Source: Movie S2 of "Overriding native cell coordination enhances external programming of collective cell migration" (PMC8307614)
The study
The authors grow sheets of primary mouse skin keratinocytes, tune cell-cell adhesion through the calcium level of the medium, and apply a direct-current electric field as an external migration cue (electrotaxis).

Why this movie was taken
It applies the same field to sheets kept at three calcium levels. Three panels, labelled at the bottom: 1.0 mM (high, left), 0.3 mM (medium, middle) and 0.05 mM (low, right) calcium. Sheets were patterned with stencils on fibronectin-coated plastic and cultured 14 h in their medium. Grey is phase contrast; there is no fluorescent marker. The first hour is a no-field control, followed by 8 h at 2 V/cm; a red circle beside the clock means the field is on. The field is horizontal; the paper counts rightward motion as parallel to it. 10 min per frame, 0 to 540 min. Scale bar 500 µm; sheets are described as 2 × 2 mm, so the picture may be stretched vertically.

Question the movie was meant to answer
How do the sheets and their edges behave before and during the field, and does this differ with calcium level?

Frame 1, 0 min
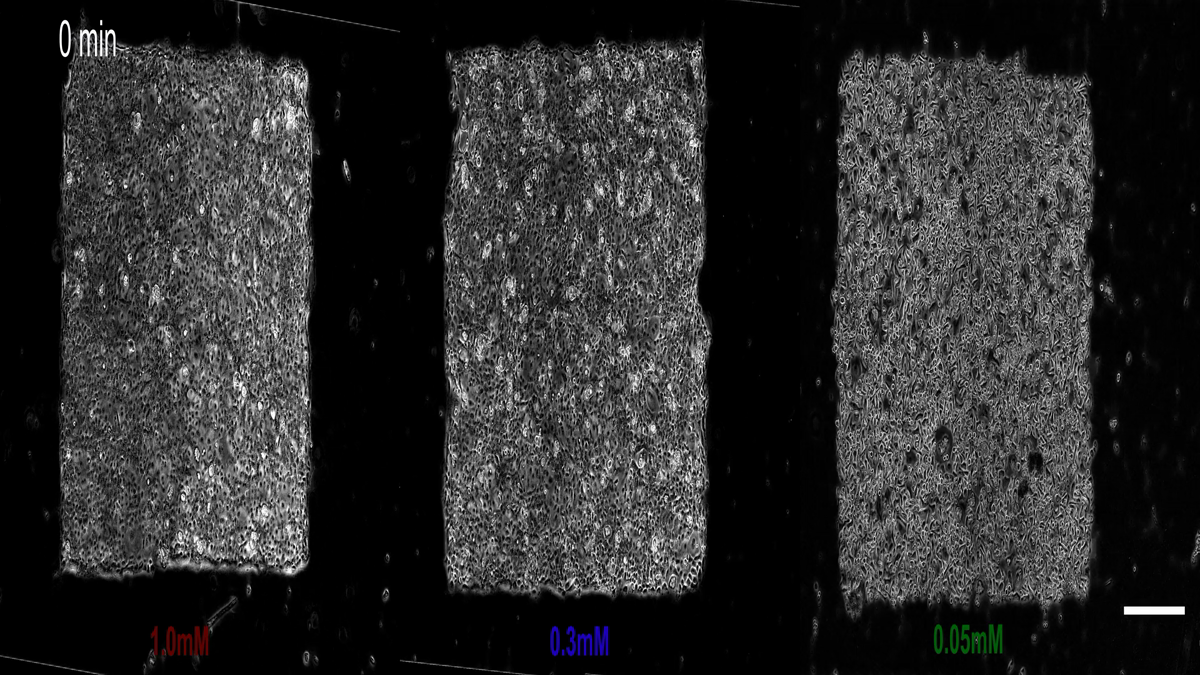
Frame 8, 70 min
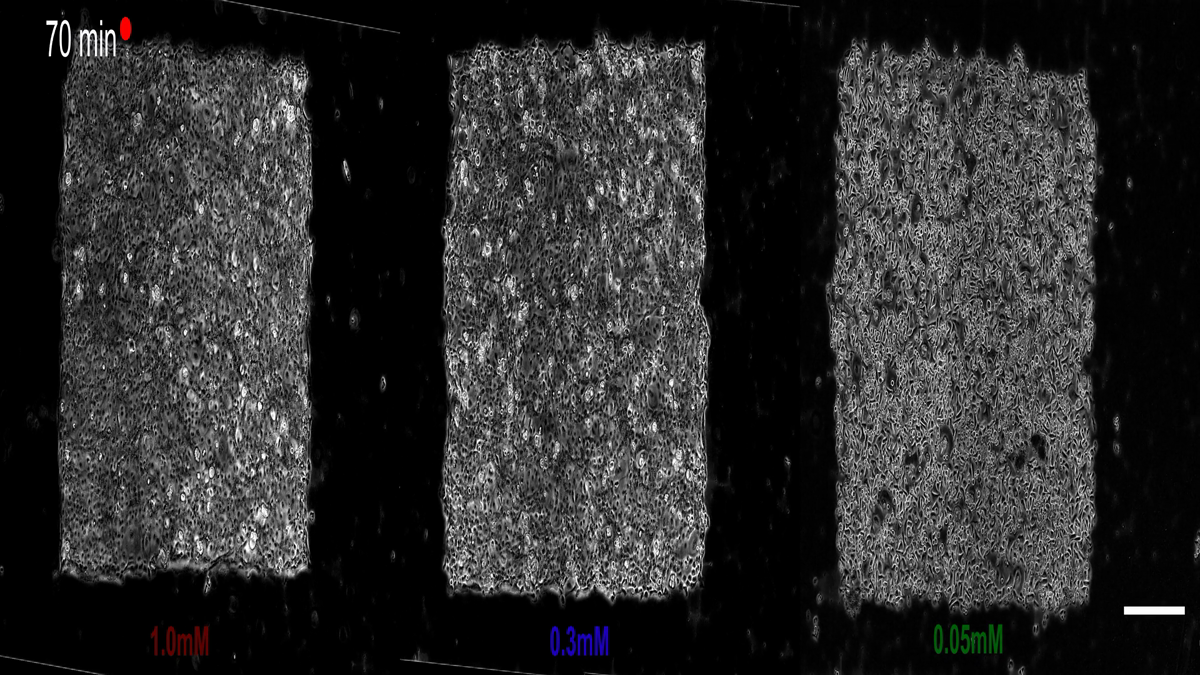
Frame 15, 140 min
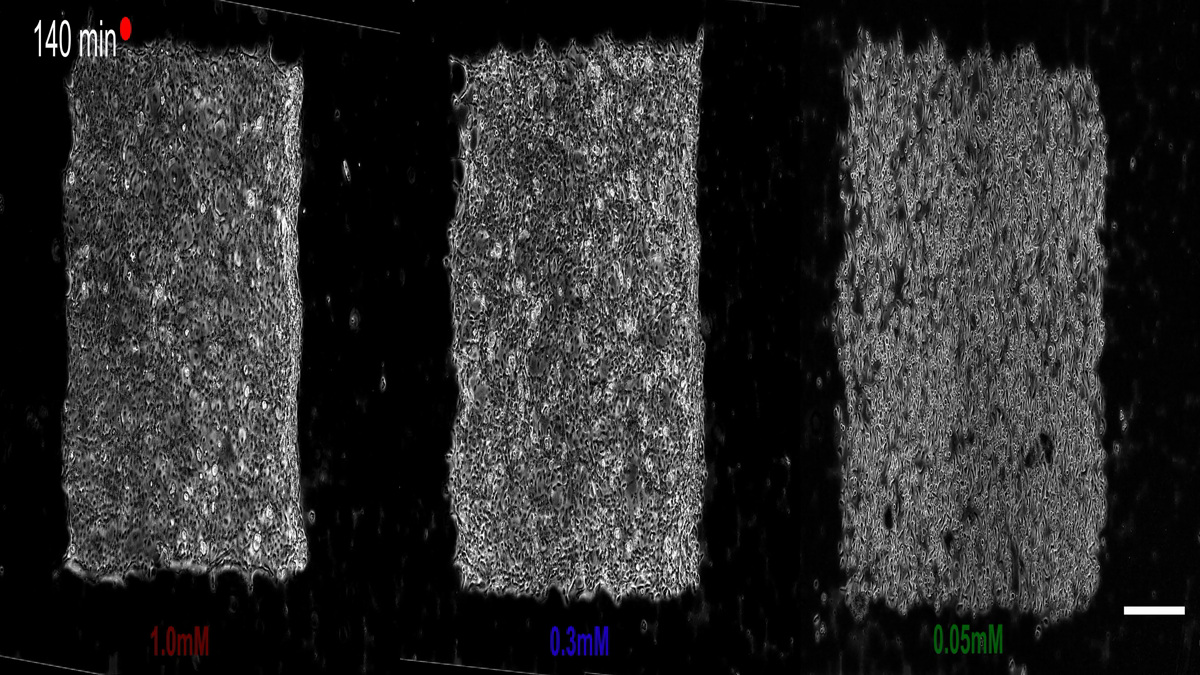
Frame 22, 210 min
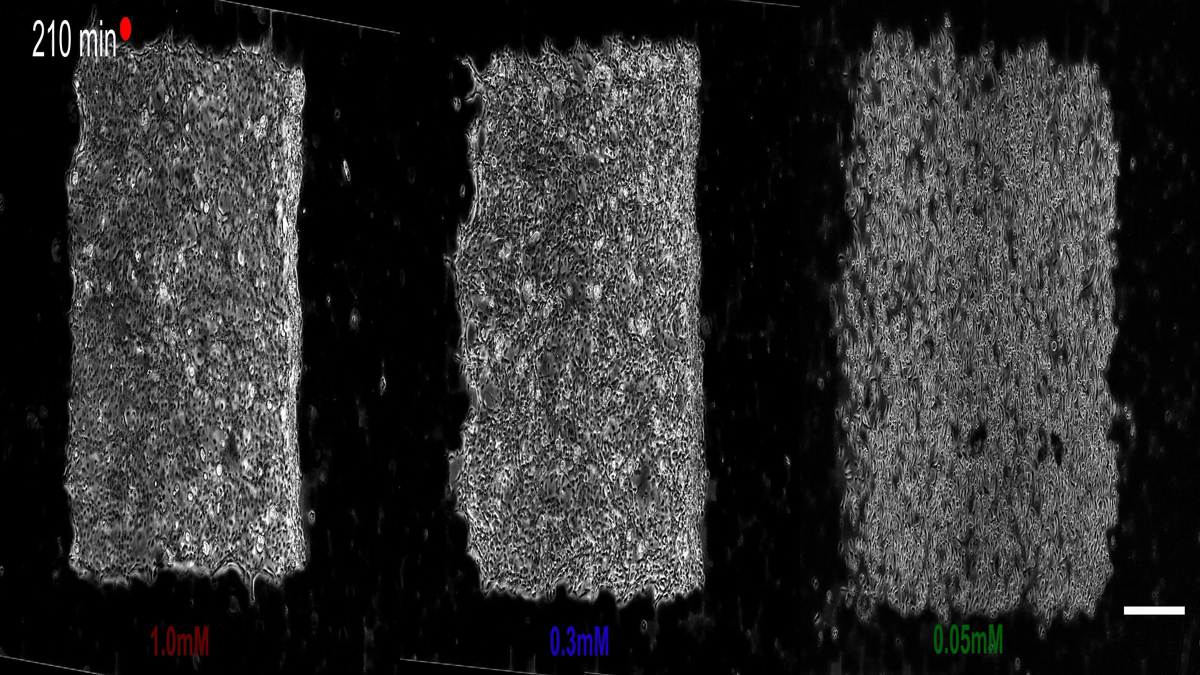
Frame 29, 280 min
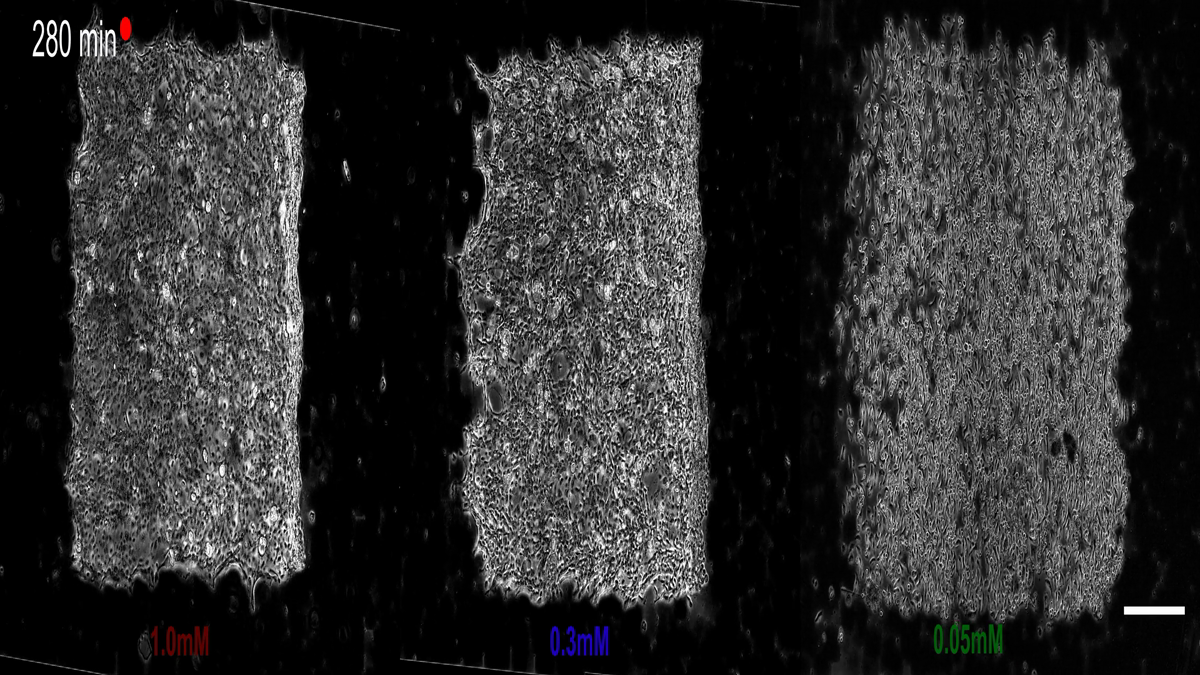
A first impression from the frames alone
Cohesive fronts draw back soon after the field starts, while the cells behind them are driven toward that front. By the notes' measurements, the 1.0 mM front retracts 70-90 µm, mostly within 30-40 min, and the 0.3 mM front retracts 20-60 µm. Interior cells of both sheets move forward over the same period, and the 0.05 mM front advances. Guidance alone predicts an advancing front, so edge cells and interior cells seem to respond differently once junctions are strong. Inference: border cells could lose integrin grip, be pulled in by junctional tension, or be damaged. Phase contrast cannot separate these.

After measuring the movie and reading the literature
Cohesive skin-cell sheets' leading edge recoils in field
When an electric field steers a tightly joined sheet of mouse skin cells, the cells behind the front move forward but the front edge itself pulls back over roughly the first hour, a result that the source paper already measures and names.

What is not tested comes first: no movie measures adhesion, traction or junction tension, so why the border lets go remains inference.

Keratinocytes crawl toward the cathode, so a steered sheet should advance at its front. In this movie that depends on how firmly its cells are joined. The high-calcium front recoils 71 µm within 40 min of field onset and 93 µm by 80 min; the medium-calcium front recoils 43 µm and later recovers; the low-calcium front advances 101 µm by 80 min. Beforehand no front moved more than 16 µm, and the opposite borders move with the field. Background and threshold checks exclude an artefact. At 20-40 min of field the high-calcium border runs backward at up to 70 µm/h while cells 260 µm behind run forward at 34.

Net retraction occurs in 4 of 4 independent untreated cohesive sheets, three of them medium calcium; the border itself runs backward in 3 of 4. S5's sheet retracts only 21 µm and its border merely slows. The high-calcium sheet is not replicated in the movies opened, because S8 reuses the same recording. Retraction is absent in 3 of 3 no-field sheets and 2 of 2 BAPTA-treated sheets, and nearly absent with an E-cadherin antibody. But a P-cadherin antibody worsens it in the paper's data, so weakening any junction is not enough.

The first reader proposed lost grip, junctional tension or damage. Blebbistatin worsens recoil and Y-27632 leaves it similar, which counts against simple contractile pulling. In the medium-calcium S3 sheet, EthD-1 rises later than recoil in 10 of 10 edge segments where it rises, and 2 more recoil without it. This is one sheet, and the paper's five-sheet mean shows some dye by 40 min, so damage follows more closely than S3 alone suggests. The authors see lamellipodia detach before cell bodies retract. Release first and gross damage second is the best reading at medium calcium; sublethal damage remains possible.

The source paper reports all of the observation. Its text describes 'powerful retraction and collapse'; Figs 1G, 2A and S5 plot the edge and the opposite border and interior velocities; Figs 3 and S6 cover onset, inhibitors and damage; Figs 4 and 5 show rescue; Fig. S4 is the no-field control. The nearest other paper opened describes recoil of non-leading edges after the field ends. Nothing observational is new here.

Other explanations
1) Actomyosin junctional tension pulls the border in. For: E-cadherin dependence. Against: blebbistatin worsens recoil (-154 vs -21 µm at 140 min, border -30 µm/h; one sheet each), as in the paper's means, n=10. Y-27632 hardly changes it (-18 µm), but its border cells run at +79 µm/h and a thin rim separates, so that edge trace may follow the rim. Authors reject simple contractility as the dominant force. About 0.12.
2) Electrical damage comes first. For: EthD-1 band at the cathodal front. Against: EthD-1 later than recoil in 10 of 10 segments; authors see a thin damage band without retraction after BAPTA. Sublethal damage is untested. About 0.15.
3) Border cells steer backward or ignore the field. For: reversed border motion in 3 of 4 sheets. Against: junction-disrupted fronts advance; authors see no retraction in single cells (S4 not opened by me). About 0.05.
4) Drift, threshold or display artefact: excluded. About 0.01.

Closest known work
PMC8307614 (source; opened): same movie and finding, quantified in replicates; says the collapse 'has not been previously reported'. Nothing observational is left as new.
Nearest other paper: PMC8962779 (passages opened): external commands compete with outward edge migration in a tug-of-war; non-leading edges recoil after the field. Same: edge and bulk respond differently. Differs: post-field recoil, not the leading edge during the field.
PMC10896364 (passages opened): MDCK edges within about 200 µm prefer outward motion. Differs: no retraction.
PMC5756539 (passages opened): kindlin-1, an integrin activator, is needed for keratinocyte electrotaxis. Relevant to grip; sheet retraction not in the passages read.
PMC10925272 (abstract opening only): cue-competition model; not opened.

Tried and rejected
Drift: first patch had no texture; second under 0.5 px. Threshold dependence: rejected. Retraction at both edges or without field: rejected. Damage first: tested per segment in S3, later than recoil in 10 of 10 segments with a rise; an earlier row-wise correlation of recoil with final EthD-1 was 0.42, not informative. S8's 1.0 mM panel as a replicate: rejected. 'Border runs backward in every retracting sheet': rejected, 3 of 4; a wider fixed window also gave +11 µm/h at the S2 0.3 mM border. 'Any junction weakening reduces recoil': rejected by PCD-1. Two script runs failed on the S8 scale bar; fixed in a check. Dewetting searches retrieved poorly.

